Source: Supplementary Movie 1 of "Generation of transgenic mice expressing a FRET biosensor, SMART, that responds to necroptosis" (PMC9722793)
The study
The authors made transgenic mice that express SMART, a FRET biosensor built from a fragment of the MLKL pseudokinase domain placed between Ypet and ECFP. It is designed to follow MLKL activation by RIPK3, a step in necroptosis (a regulated form of cell death). They test how the sensor behaves in primary cells and in living mice.

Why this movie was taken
It tests the sensor in primary cells. Thioglycollate-elicited peritoneal macrophages from SMART mice were given BV6 (IAP inhibitor, 1 µM) plus zVAD (caspase inhibitor, 20 µM), a combination used to trigger necroptosis. Single panel, live widefield imaging with a 60x oil lens. Pseudocolour codes the FRET/CFP emission ratio (a higher ratio means more FRET); no colour key or scale bar is visible in the frames supplied. The printed clock runs from 120 to 265 min, about 5 min per frame over 30 frames; time zero is presumably the addition of the drugs, but this is not stated.

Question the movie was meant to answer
Does the FRET/CFP ratio of the cells change over time after this treatment, and if so, how and when?

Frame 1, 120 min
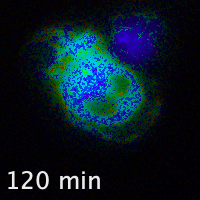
The main cell is a peritoneal macrophage that is still intact about two hours into the clock, its sensor-filled body bordered by thin, spread margins. In macrophages, cIAPs normally keep TNF-receptor signalling directed toward survival, and caspase-8 cleaves RIPK1 and RIPK3. BV6 depletes the cIAPs and zVAD blocks the caspase, so autocrine TNF, known from other work to drive necroptosis in caspase-inhibited macrophages (PMC6134143), can lead RIPK1 and RIPK3 into a necrosome. RIPK3 then phosphorylates MLKL, which oligomerises and breaches the plasma membrane. In cell lines, the SMART ratio rises only with RIPK3 and MLKL present and tracks the move of oligomerised MLKL to the plasma membrane, without needing phosphorylation of the sensor itself (PMC6203740). It should therefore report a step just before rupture, not death itself.

If the scale follows the usual convention, most of the cytoplasm is at low to intermediate ratio, though a single frame gives no baseline. Two rounded areas hold little sensor and read at higher ratio. Nuclei look like this in other SMART cells of the study, so these are probably nuclear lobes or two nuclei, with vacuoles less likely. Their ratio, like that of the thin margins, comes from weak signal and is less reliable. The rounded neighbour gives a nearly uniform, lowest-range ratio. It may be already damaged, poorly expressing the sensor, or out of focus; this frame cannot tell which.

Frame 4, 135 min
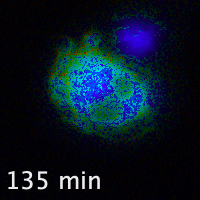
The macrophage is still remodelling its edge, and its sensor shows no clear sign yet of MLKL activation. By 125 min it had pulled back the broad lobe on the side away from the two sensor-poor areas, and it then put out small, short-lived protrusions from the same margin. This quick turnover is probably actin-driven ruffling, as expected of a living macrophage. Early blebbing is possible, but the body does not swell and the cytoplasm keeps its sensor, so a major membrane rupture is unlikely.

The FRET/CFP ratio does not rise across the cytoplasm. The centre is, if anything, slightly lower, a shift too small to separate from changes in cell thickness or focus. RIPK1 and RIPK3 may already be assembling, but this sensor would not show that step. The two sensor-poor areas persist side by side, so they are real compartments, still most like nuclear lobes or paired nuclei. The neighbour looks more compact and keeps its lowest-range ratio, through rounding or defocus.

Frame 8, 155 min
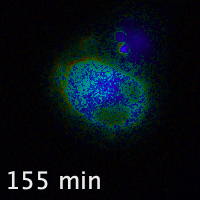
The macrophage is drawing in its spread edges and rounding up, while its cytoplasm still gives no convincing sign of MLKL activation. It was still extending a protrusion at 140 min, but by 155 min most of the thin margin is gone, leaving a smoother oval body. This probably reflects weaker adhesion and less actin-driven spreading, either as early stress before necroptosis or as ordinary retraction. The body does not balloon, and it stays well outlined by sensor. It dims abruptly at 155 min, in the same frame that a small ring beside the neighbour turns into a compact bright spot, so a focus change is the likelier cause than bleaching or leakage.

The low-ratio centre becomes patchier, within the earlier fluctuation. The high-ratio crescent lies on the same side of the macrophage and of this small body, suggesting channel misalignment rather than local MLKL activation.

The neighbour dims from 145 min. One small round body had been visible at its edge since the start; a second shows clearly by 150 min as a ring next to the first. These may be blebs or attached vesicles, favouring a damaged cell, though a focus change could also have revealed the second.

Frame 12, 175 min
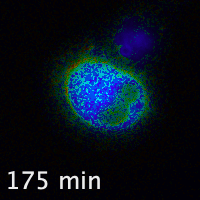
The macrophage has settled into a rounded but intact state, and SMART still gives no convincing sign of MLKL activation. Its spread margin does not return and the smooth oval body neither balloons nor loses sensor. The cytoplasm is brighter again by 160 min and stays so, which argues against bleaching or leakage as the cause of the dimming at 155 min. A focus change probably contributed, and rounding may also place more sensor-filled cytoplasm in the light path.

The cytoplasmic ratio fluctuates and ends slightly lower at 175 min than at 160 min. Necrosome assembly could be under way, but the later step that SMART follows in other cells, oligomerised MLKL moving to the plasma membrane (PMC6203740), has not registered.

The two sensor-poor areas draw together by 170 min and at 175 min form a two-lobed shape indented by cytoplasm. This favours a lobed nucleus that excludes much of the sensor, though adjoining vacuoles remain possible.

The neighbour stays at lowest-range ratio, and both small ringed bodies persist at its edge, the one farther from the macrophage more faintly.

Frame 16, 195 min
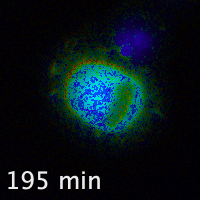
The macrophage may be starting to switch SMART on, while its membrane still holds. The cytoplasmic ratio sinks to its lowest values at 180 and 185 min, turns upward at 190 min and by 195 min has moved higher across most of the body, leaving scattered low patches. So far it has only regained the level seen at 120 min, so this is a hint, distinguished by two successive upward steps after the low point. If it continues, oligomerised MLKL is probably beginning to reach the plasma membrane, leaving active RIPK3 free to bind the sensor and change its conformation, the model proposed from cell lines (PMC6551708). Focus or thickness effects are not excluded. The neighbour's unchanged ratio argues weakly against a shift in the optics, since it sits at the bottom of the scale.

The body neither balloons nor empties, so any activation precedes visible rupture. Faint, thin extensions reappear on opposite sides from 190 min, perhaps renewed ruffling or early blebs.

The two sensor-poor lobes narrow and merge into one elongated band. Fusing vacuoles would tend to round up, so a bent or lobed nucleus turning in the cell is now likelier. Its higher ratio remains less reliable because the signal there is weak.

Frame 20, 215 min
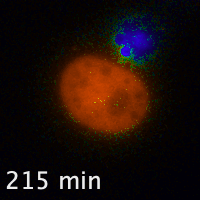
The macrophage now switches SMART on across its whole body, most simply because oligomerised MLKL is moving to the plasma membrane and active RIPK3 is changing the sensor's conformation. The ratio clearly leaves its earlier range at 200 min, climbs again at 205 min and sits at the top of the displayed range by 210 min, where any further rise would be hidden. Centre and periphery rise together. So steep a climb after more than an hour of low ratio suggests threshold-like necrosome signalling. Lysis alone is a poor explanation, since pyroptotic macrophages in the same study empty with a falling ratio.

The body enlarges as the ratio rises, its projected area growing by about a quarter from 195 to 215 min, mostly by 205 min, and its faint extensions disappear. This fits early water entry through a failing membrane, though flattening or focus may add to it. Small sensor-poor spots, probably vacuoles or swollen organelles, appear from 200 min, and the probable nucleus shortens to a compact oval.

At 215 min the nucleus gains signal while the surrounding cytoplasm loses some and the small spots stay visible. Sensor is therefore probably crossing a leaky nuclear envelope. In L929 cells the nuclear membrane also fails before the plasma membrane (PMC6203740). The cytoplasm's slight dimming is partly this redistribution, and possibly early leakage; most sensor remains inside.

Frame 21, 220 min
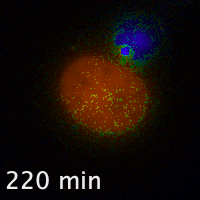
The macrophage is probably now losing sensor through a failing plasma membrane, while the sensor left inside stays mostly in its high-FRET state. The whole body dims clearly within 5 minutes, continuing the slight fall at 215 min, but neither collapses nor swells noticeably further. SMART carries two fluorescent proteins, so its escape would need sizeable lesions rather than mere ion leakage. This order, with the ratio rising first and signal falling about 10 minutes after the plateau, fits MLKL activation preceding membrane rupture. The neighbour also dims a little, so a change in focus or illumination may contribute, but the small body at its edge remains compact and bright.

The probable nucleus almost vanishes because its signal has come close to that of the cytoplasm. This extends the filling that began at 215 min, and points to sensor equilibrating across the nuclear envelope before the cell empties. Most of the small sensor-poor spots fade as well, either as they too admit sensor or through slight defocus. Scattered lower-ratio points multiply, mostly in one half of the cell; noise in a weakening signal explains them better than local sensor switch-off, although a slight overall fall in ratio is possible.

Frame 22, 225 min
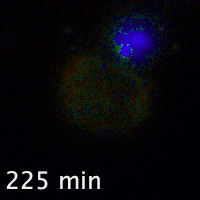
The macrophage ruptures: within 5 minutes it loses nearly all its soluble sensor, leaving a faint ghost that keeps roughly the footprint of the intact cell. The slow fall at 215 and 220 min thus gives way to abrupt emptying, as expected when leaky lesions widen enough for a two-fluorophore protein to escape. MLKL may make these openings itself, or osmotic swelling may tear a membrane it has weakened. The neighbour brightens and its small attached body sharpens into a ring, so defocus or dimmer illumination cannot easily explain the loss, which strengthens the leakage reading at 220 min.

A trace of signal remains, somewhat clearer along parts of the rim, probably trapped sensor or autofluorescence in the corpse. Its mixed high and low ratios are mostly noise and do not show SMART switching off. The macrophage therefore empties about 30 minutes after its ratio began to rise and 15 minutes after reaching the plateau, consistent with MLKL activation preceding necroptotic lysis.

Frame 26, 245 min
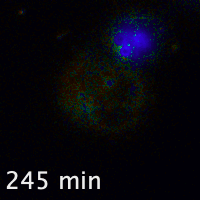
The macrophage is now a corpse that neither reseals nor recovers its sensor. Its faint remnant stays in place for 20 minutes after the abrupt emptying, so nearly all the releasable sensor had left by 225 min. The persistent footprint suggests that cytoskeleton, organelles and attached membrane hold the remains together after the soluble protein has gone.

Within this shell, the residual signal becomes less even. A lower-ratio patch appears on the side away from the neighbour by 230 min and persists, and a small lowest-ratio spot is distinct near the middle by 240 min. These are probably settling organelles or granules with CFP-range autofluorescence, or trapped sensor. With so little signal, they do not show SMART returning to its inactive state.

The neighbour keeps its bright, lowest-range signal and ringed body. If it is dead, it has not emptied as the macrophage did, so autofluorescence or retained, unresponsive sensor is plausible.

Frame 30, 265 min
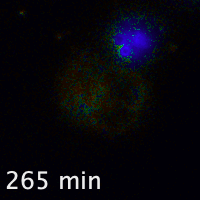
The macrophage stays an emptied corpse to the end: its faint footprint neither refills, disperses nor shrinks clearly over these 20 minutes, so lysis was complete and irreversible on this timescale. The lower-ratio patch on the side away from the neighbour persists beside a darker interior zone. Retained organelles around a sensor-poor nuclear remnant could produce this pattern, but the signal is too weak to identify them. The small lowest-ratio spot near the middle is gone by 250 min, so it was more likely a loose granule or drifting particle than a settled organelle.

The neighbour remains bright and at lowest-range ratio, without the macrophage's rise or emptying.

In this macrophage, then, the ratio stayed low until about 185 min, climbed from 190 to 210 min, and preceded emptying by 225 min. That order fits RIPK3 acting on MLKL before rupture, but one cell without a RIPK3-deficient or inhibitor control cannot prove the cause.

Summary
In macrophages, BV6 removes the cIAPs and zVAD blocks caspase-8. From other work, this lets RIPK1 and RIPK3 form a necrosome that phosphorylates MLKL, which then breaches the plasma membrane. In cell lines, the SMART ratio depends on RIPK3 and MLKL and tracks oligomerised MLKL moving to the plasma membrane, without needing phosphorylation of the sensor itself (PMC6203740).

The main macrophage begins spread and ruffling at 120 min, with a low to intermediate ratio. It draws in its margins by 155 min and stays rounded and sensor-filled, while the ratio drifts down to its lowest values by 185 min. The ratio turns upward at 190 min, leaves its earlier range by 200 min and reaches the top of the displayed range across the whole body by 210 min, while the cell enlarges. At 215 min the probable nucleus gains sensor as the cytoplasm dims slightly, and at 220 min the whole cell dims. By 225 min it has lost nearly all its sensor, most simply through membrane rupture, and its faint corpse persists to 265 min. The neighbour stays at lowest-range ratio and neither responds nor empties, so its state remains unknown.

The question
Yes, the ratio changes in the main macrophage. It is low to intermediate from 120 min, lowest at 185 min, rises from about 190 min and is high throughout the body by 210–215 min, before the cell empties by 225 min. After that, the signal is too weak to give a meaningful ratio.

The movie answers whether and when clearly for this cell, but how only partly. The rise is cell-wide and takes about 15–20 minutes, yet no colour key allows its size to be measured and the top of the scale is reached. The neighbour does not respond, so the change is not shared by both cells. Macrophages undergoing pyroptosis in the same study empty with a falling ratio, so lysis alone is a poor explanation. Necroptotic RIPK3–MLKL signalling is the likely cause, but no untreated, RIPK3-deficient or inhibitor control is shown for this treatment.

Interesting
First, the macrophage rounds up by 155 min, about 35 minutes before its ratio rises. Stress signalling upstream of MLKL may weaken adhesion, or this may be ordinary retraction. The order is clear, the link uncertain. Imaging actin and adhesions in many cells, with and without RIPK1 or RIPK3 inhibitors, would test it.

Second, the cell keeps most of its sensor until about 10 minutes after the plateau, then empties abruptly. MLKL lesions may need time to grow, or repair by ESCRT-III may hold off rupture; in L929 cells, loss of the ESCRT-III protein CHMP4B shortens the release of a nuclear protein (PMC6203740). The delay is fairly clear at 5-minute sampling, the mechanism a guess. Faster imaging with a membrane-impermeant dye, a labelled MLKL and ESCRT-III depletion could separate these.

Third, the probable nucleus fills with sensor at 215–220 min, before the cell empties. Its signal rises by about a quarter at 215 min while the cytoplasm falls, which defocus alone does not explain. A nuclear envelope that leaks before the plasma membrane ruptures is the likely reason, as reported in L929 cells (PMC6203740). Nuclei also fade into the cytoplasm before emptying in a pyroptotic macrophage of this study, so this may be a general feature of lytic death. A nuclear marker and a labelled nuclear protein in confocal stacks would confirm it.

